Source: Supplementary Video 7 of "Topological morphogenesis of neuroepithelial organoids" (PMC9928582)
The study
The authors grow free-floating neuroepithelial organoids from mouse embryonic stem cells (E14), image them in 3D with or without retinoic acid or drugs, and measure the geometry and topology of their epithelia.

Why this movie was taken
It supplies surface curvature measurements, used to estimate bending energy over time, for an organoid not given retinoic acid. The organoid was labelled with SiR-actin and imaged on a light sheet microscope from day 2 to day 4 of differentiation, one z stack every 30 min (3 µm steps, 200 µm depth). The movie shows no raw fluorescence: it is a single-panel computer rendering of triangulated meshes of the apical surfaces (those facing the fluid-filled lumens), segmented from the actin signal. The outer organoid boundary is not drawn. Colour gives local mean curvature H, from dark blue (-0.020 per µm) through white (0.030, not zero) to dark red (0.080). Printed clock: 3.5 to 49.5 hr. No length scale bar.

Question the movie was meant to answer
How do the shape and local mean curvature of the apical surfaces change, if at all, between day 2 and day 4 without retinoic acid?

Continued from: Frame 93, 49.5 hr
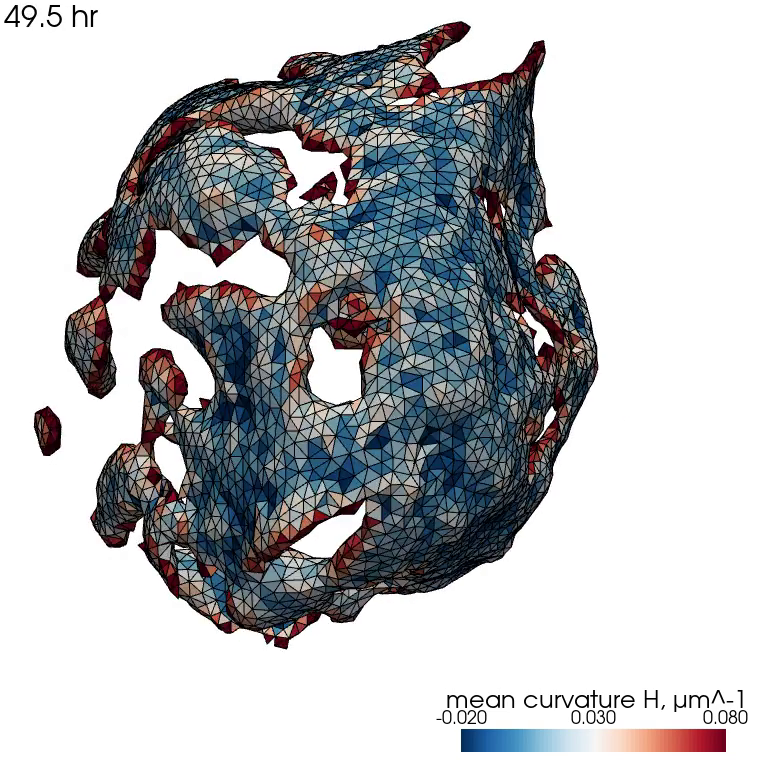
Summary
In this organoid, neuroepithelial cells line closed lumens with their apical faces, and the lumens join, flatten and occasionally pinch off. At 3.5 hr there are dozens of seemingly separate, mostly rounded or short-branched apical surfaces, arranged near the outline of the aggregate. Through about 15 hr they link into tubes and broaden. From about 17.5 hr the tubes close into loops, giving a network with windows by 21.5 hr. Slender links often break, as at 26.0 hr, while broad joins usually persist; some contacts fail before widening. From 35 to 47 hr windows fill, most completely on the right, and a thin central bridge formed at 40–41 hr becomes lasting. By 49.5 hr one perforated, shell-like surface dominates, while lumens on its left margin appear to separate and an upper notch distorts its outline. The cells are not drawn, so the mechanism is inferred: apical junctions probably remodel where lumens abut, and cortical tension smooths the joins. In other organoids, lumen fusion is driven mainly by luminal pressure (MDCK, pancreatic) or by cell motion at near-zero pressure (an epiblast model) [PMC12238380]; this movie cannot tell which applies. Narrow links may also flicker because of 3 µm steps and segmentation.

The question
Without retinoic acid, the apical surfaces change markedly. Many small lumens with H often near or above 0.08 per µm (3.5 hr) become a looped network of intermediate curvature (21.5 hr), then a perforated sheet (35.0 hr) and finally broad walls (49.5 hr). Read from the colours, median H on the visible surface falls from about 0.04 to 0.02 per µm, and to about 0.013 on the smooth right face. High curvature persists at window rims and on small remaining lumens; clearly negative patches stay a small minority. For this organoid, the movie answers the shape and local-curvature question clearly. It answers the energy question only partly: area grows as H falls, so total bending energy cannot be read by eye. The far side is not seen through the windows. A companion movie of one retinoic-acid-treated organoid keeps separate, smooth tubes and bulbs at 49.5 hr instead of a shell. Companion movies of the present organoid print clocks about 3.5–4 hr later for matching scenes, so intervals are safer than absolute times.

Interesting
1. The lumens lie in a shell and flatten within it, with high-H rims around the windows. The windows may be tissue pillars linking an outer epithelium to an inner cell mass. The larger windows are also dark in the SiR-actin projection, so they are real gaps in the apical surface. Moderately sure; cross-sections stained for nuclei, ZO-1 and laminin would test it.

2. Some contacts fail before becoming broad joins: the left lumen touches the Y's left arm at 15.0 and 18.5 hr but joins it lastingly only from about 27.5 hr, and the rounded lumen touches a side spur at 28–29.5 hr, lets go, and fuses by 31.5 hr. Junction exchange may be a reversible, rate-limiting step. Moderately sure of the pattern, unsure of the cause, because segmentation could mimic it. Faster imaging of ZO-1 with sparse membrane labelling, dye injected into one lumen, and myosin inhibition would help.

3. Late remodelling is uneven: the right face smooths while the left margin seems to shed lumens and a notch forms above. The notch and bulge are also visible in the actin projection. The left margin is dimmer there, so its fragments may be incomplete segmentation; regional differences in growth, tension or fate, or phototoxicity, are other possibilities. Low confidence; multi-view imaging of replicates, low-light controls, and proliferation and fate markers would separate these.

